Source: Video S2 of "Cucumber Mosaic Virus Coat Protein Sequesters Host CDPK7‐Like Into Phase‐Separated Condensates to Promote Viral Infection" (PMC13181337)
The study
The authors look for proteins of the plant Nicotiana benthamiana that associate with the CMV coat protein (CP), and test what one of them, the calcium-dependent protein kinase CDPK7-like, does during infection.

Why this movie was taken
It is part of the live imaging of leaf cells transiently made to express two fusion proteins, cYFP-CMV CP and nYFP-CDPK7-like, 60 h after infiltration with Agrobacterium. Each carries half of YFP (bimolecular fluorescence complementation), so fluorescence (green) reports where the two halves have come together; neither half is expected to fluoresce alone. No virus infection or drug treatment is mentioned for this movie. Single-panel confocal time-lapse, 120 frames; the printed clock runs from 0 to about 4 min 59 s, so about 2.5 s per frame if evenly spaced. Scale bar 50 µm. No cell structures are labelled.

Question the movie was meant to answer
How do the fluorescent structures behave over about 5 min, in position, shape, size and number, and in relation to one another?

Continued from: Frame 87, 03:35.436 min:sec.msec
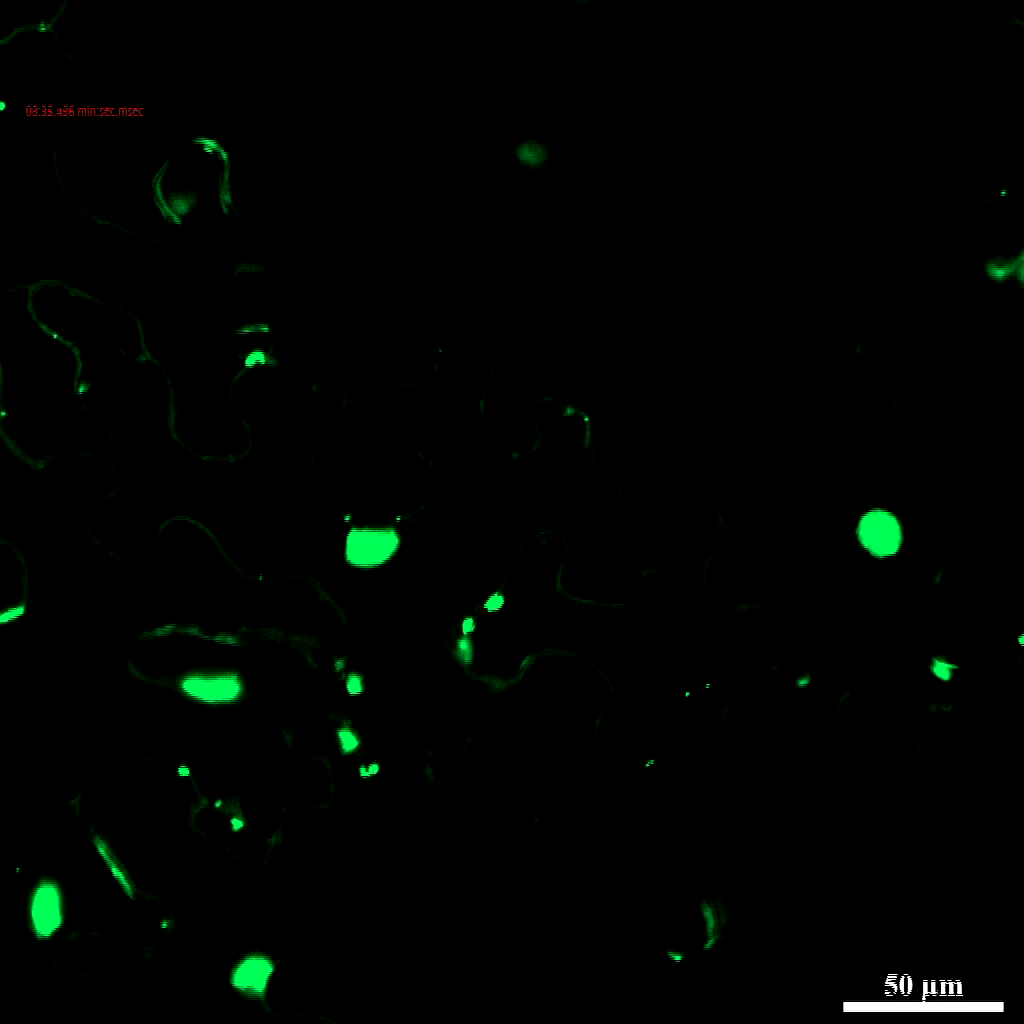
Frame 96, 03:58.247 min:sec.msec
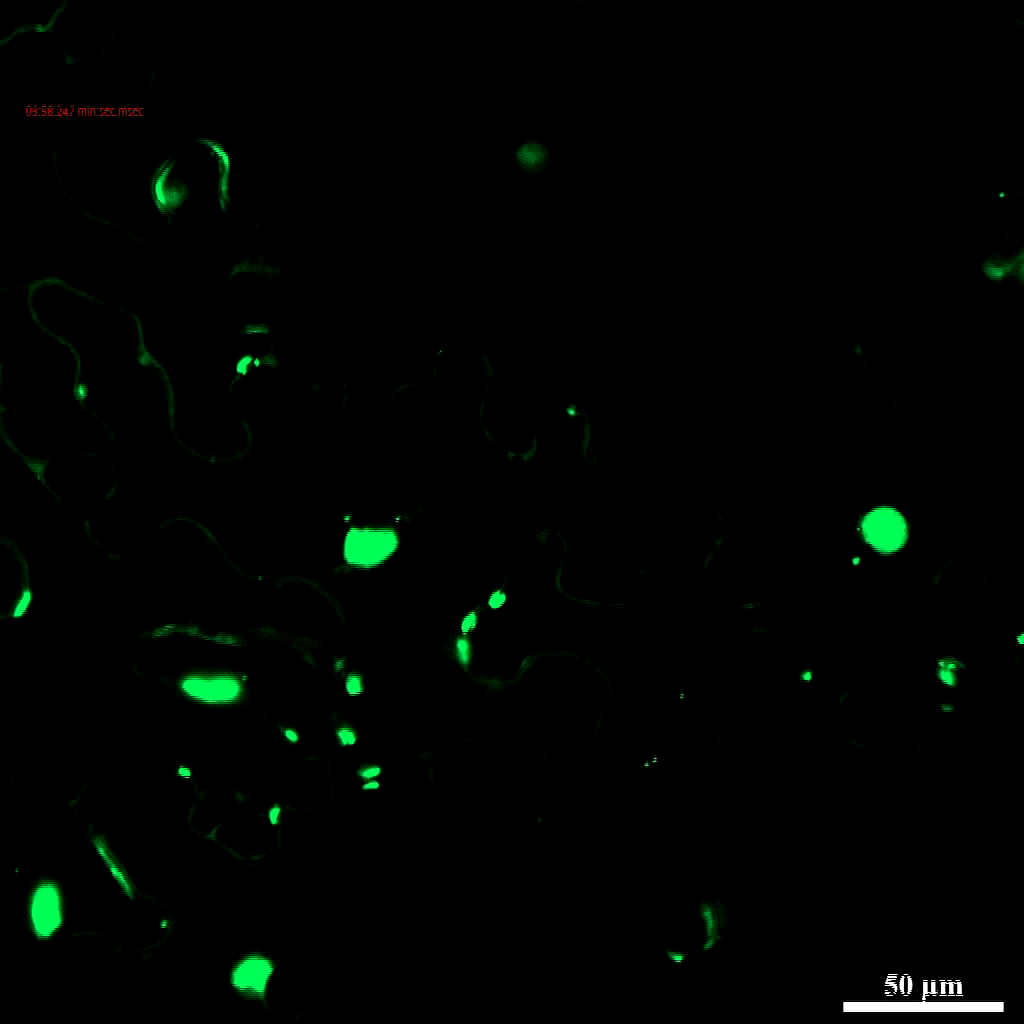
The newest fusion candidate comes apart, so CP–CDPK7-like bodies can pass between neighbours rather than merging for good. Within about 3 s the marginal body that seemed to absorb the arriving one extends a dimmer piece toward the bilobed body some 10 µm away. The piece bridges to it and gathers there as the upper body returns to its size before the arrival. The same body was therefore probably handed on almost intact, although soft material drawn out by streaming would look similar. The clump then opens into two short parallel bodies. The upper-left curved body also pinches off a small punctum.

On the upper-left cell margin, a punctum runs down to a stationary spot and is lost against it while the spot enlarges, so that spot can receive moving bodies. In the lower-left network, one body moves about 12 µm along the loop, and a smaller companion disappears beside it, through joining or leaving focus. A punctum, if one throughout, passes a marginal spot, covers roughly 27 µm at about 5 µm/s, then slows near the large round mass, which itself shifts another 2 µm. A dim body between these groups sharpens almost in place, so it probably rose into focus. The central bodies stay distinct and the other large masses remain anchored.

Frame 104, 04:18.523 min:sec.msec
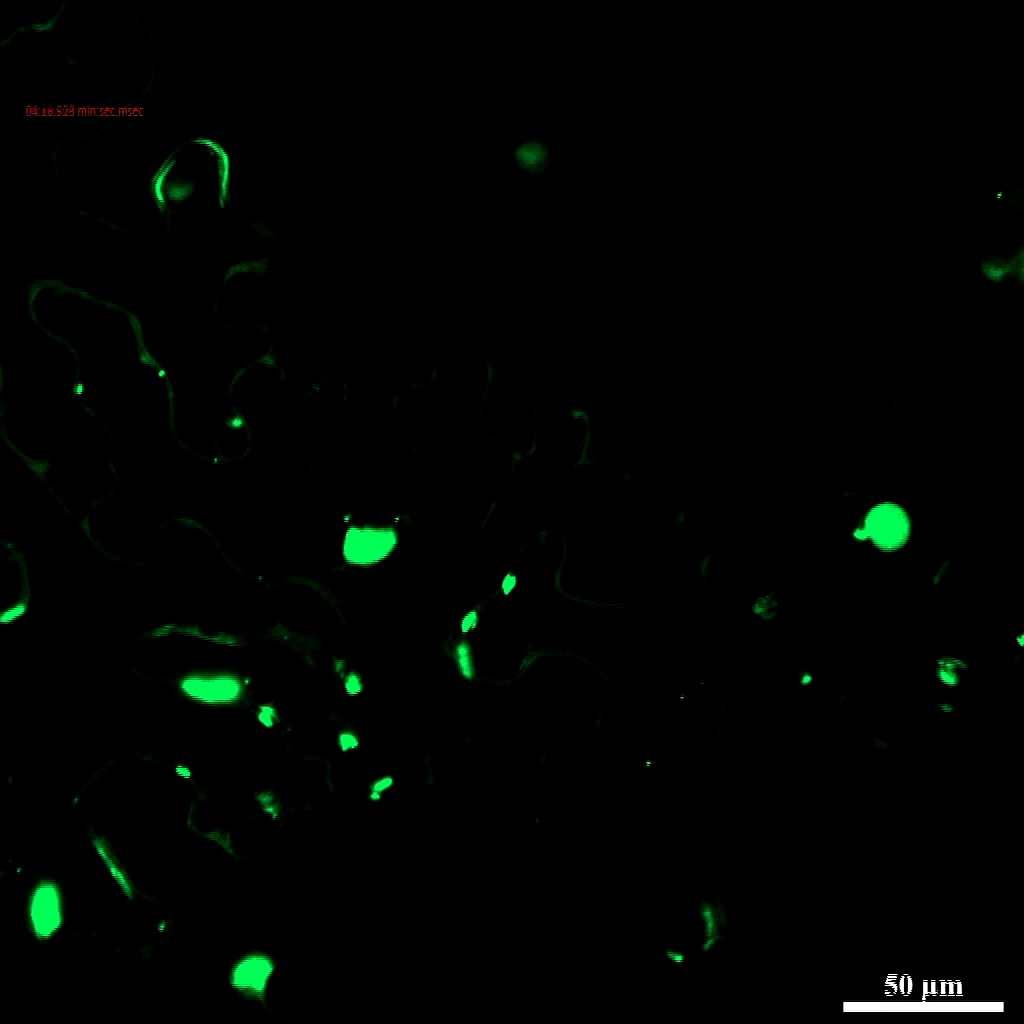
Streaming carries a whole group of CP–CDPK7-like bodies along a cell edge. The curved upper-left body leaves its strand and covers about 18 µm, at up to 1.4 µm/s, then slows and rounds up, so its shape appears to follow the flow. Its small punctum trails behind, closes in and is no longer resolved, either joined or out of focus.

At the large round mass, the nearby punctum reaches the flank, vanishes for roughly 10 s, and then a bump protrudes from the left side. If it is the same body, it slipped behind or over the mass, so a body that disappears at this flank need not have been absorbed. The mass itself edges about 1 µm farther.

The two parallel bodies pivot and slide end to end, touching but still lobed. A body near the elongated mass waits about 10 s, then moves some 9 µm and becomes larger and irregular. In the lower-left loop, a compact body becomes a dim patch within seconds, through defocus or spreading. The upper-left arms reconnect into an arc. The central bodies stay separate, and the other large masses remain anchored.

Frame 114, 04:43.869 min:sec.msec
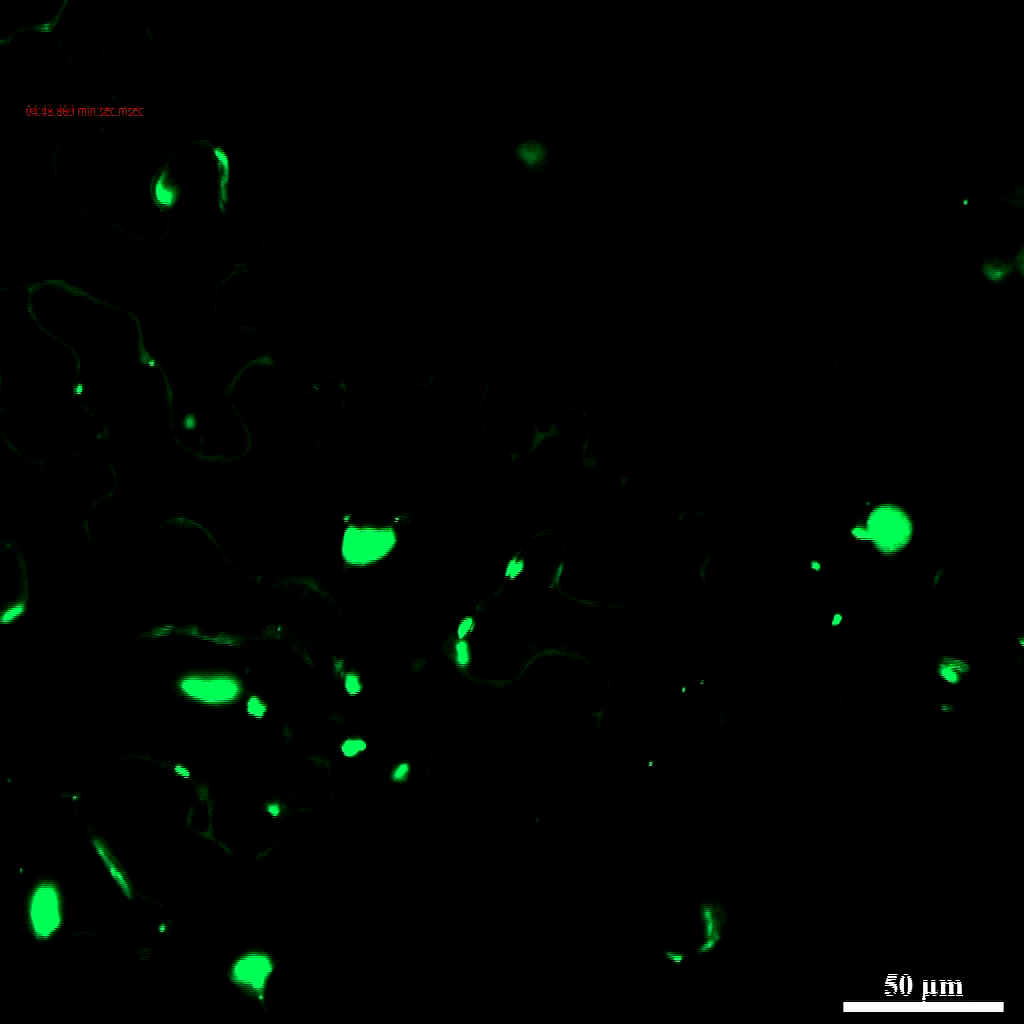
Streaming accelerates near the large round mass, carrying two CP–CDPK7-like bodies toward it in what looks like a shared burst. A dim patch first sharpens over about 15 s while moving only some 6 µm. In the last 5 s it and a nearby body apparently travel about 15 and 18 µm, at least 3 µm/s if identities hold, but stop short of contact. The bump on the mass persists throughout, consistent with docking rather than rapid absorption.

In the upper-left ring, the dim inner body brightens against the left arm until a compact, saturated body sits there, so complexes are collecting at that spot or rising into focus.

Elsewhere, bodies keep deforming and regrouping. The end-to-end pair advances about 7 µm; its smaller lobe detaches, dims and disappears, leaving a compact body. In the central group, the lower patch shortens and the middle body closes against it, still with a visible boundary, while the upper body moves off. A punctum at upper left smears, crosses its cell lobe by about 15 µm and becomes round but dim. The lower-left patch becomes compact again after a neighbouring punctum vanishes, making permanent dispersal unlikely. The large masses remain anchored.

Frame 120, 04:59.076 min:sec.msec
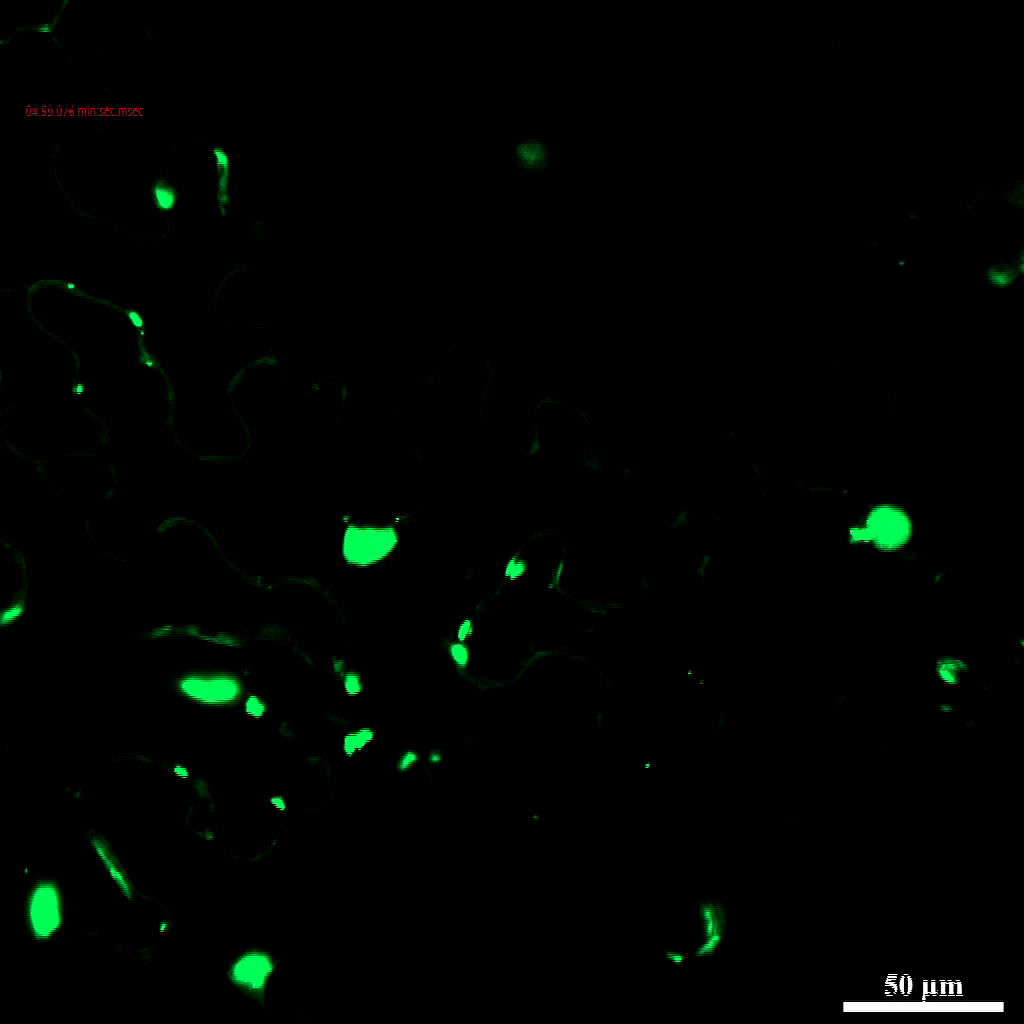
Streaming completes the delivery to the large round mass. The two CP–CDPK7-like bodies that had stopped short of it now close in within about 5 s and cease to be resolved, one after the other. The bump on the mass's flank grows longer and lobed as they arrive. Both have probably docked there, but the lumpy outline shows no full coalescence, and overlap remains possible.

At upper left, the dim body starts slowly, peaks near 4 µm/s as it brightens and reaches the cell margin, passes a marginal spot that stays put, then decelerates. It covers roughly 36 µm, so a moving body and an anchored one can meet and separate. The ring's crown fades, leaving its compact left body apart from the right arm.

The central lower body rounds up but stays distinct from its neighbour. An irregular body below them becomes bilobed and about a third larger as a dim patch appears against it, perhaps another body joining. The large masses remain anchored.

Over 5 min, the complexes thus behave as slow or fixed masses and deformable, intermittently transported smaller bodies. Some contacts come apart within seconds, while at least one early merger stayed single for over a minute.

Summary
In these epidermal cells, CP–CDPK7-like complexes sit in two kinds of structure: large, slow or fixed masses and smaller bodies carried intermittently by the cytoplasm. At 0 s both are already present, mostly along pavement-cell margins. Small bodies wait, then travel 10–45 µm at about 1–6 µm/s, as expected for actin–myosin streaming, which was not tested; in these cells a myosin-bound compartment averages about 3 µm/s, and inert inclusion bodies move at about the speed of organelles, near 1 µm/s (PMC4591342). They smear or lengthen on the move and often compact on stopping (1:15–1:51). Two bodies merge at about 0:15 and stay single for over a minute. Another pair joins in the upper-left cluster by 2:22, rounds into one oval by 2:50 and later sheds a small punctum (3:58). The central pair joins near 2:22 and divides by 3:15, and a necked mass pinches through near 1:20. A body arriving near 3:35 is handed on to a neighbour by 3:58. Two bodies reach the large round mass by 4:59, leaving a lobed protrusion. That mass shifts about 9 µm during the movie; the others move a few µm at most.

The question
The movie answers partly. Position and shape are clear: large masses stay or creep, while small bodies move in bursts and deform. Neighbours touch, join and separate with mixed outcomes. The best fusion candidate is the merger at 0:15, where the combined signal is kept and the body stays single; the upper-left joining is second, because it rounds up, though part of its signal is lost. The best fission candidates are the necked mass and the central mass, whose two pieces together cover nearly the parent's area (3:15). Saturation, a single focal plane and frames about 2.5 s apart prevent proof, and changes in number cannot be measured, because bodies enter and leave focus. Without a control or marker, this movie cannot show what the bodies are or whether the pairing causes their behaviour. In the same paper's photobleaching movie (Video S3), one bleached structure fell to about 12% of its signal and regained about 55% by 4:39. Complexes in at least one structure can therefore exchange, although focus also changed there.

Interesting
1. The round mass, dim and uneven at 0 s, doubles in area to about 150 µm², mostly by 2:50, and is smooth and about 14 µm wide by 3:58 while it shifts. It could be a nucleus migrating or rising into focus, or an aggregate gaining complexes. The change is certain, the cause is not. A nuclear marker with z-stacks would decide.

2. The large central mass has a flat upper edge from about 10 s onward. A small punctum sits near one corner from the start and near the other from about 1:30, both lasting to 4:59. The mass may be soft and pinned by cytoskeleton or membrane, or pressed against the vacuole. I am fairly sure of the shape, but the pinning is a guess. Actin and tonoplast markers, latrunculin B and photobleaching recovery would test it.

3. A spot on an upper-left cell margin brightens from a dim patch during the first 1:40, then stays put to 4:59, and a travelling punctum is lost against it near 3:50 as it enlarges. It may mark a membrane or wall contact site, possibly near plasmodesmata, though an immobile aggregate is equally plausible. Confidence is high in its persistence and low in its identity. Callose staining and a plasma-membrane marker would help, alongside a non-interacting BiFC control.

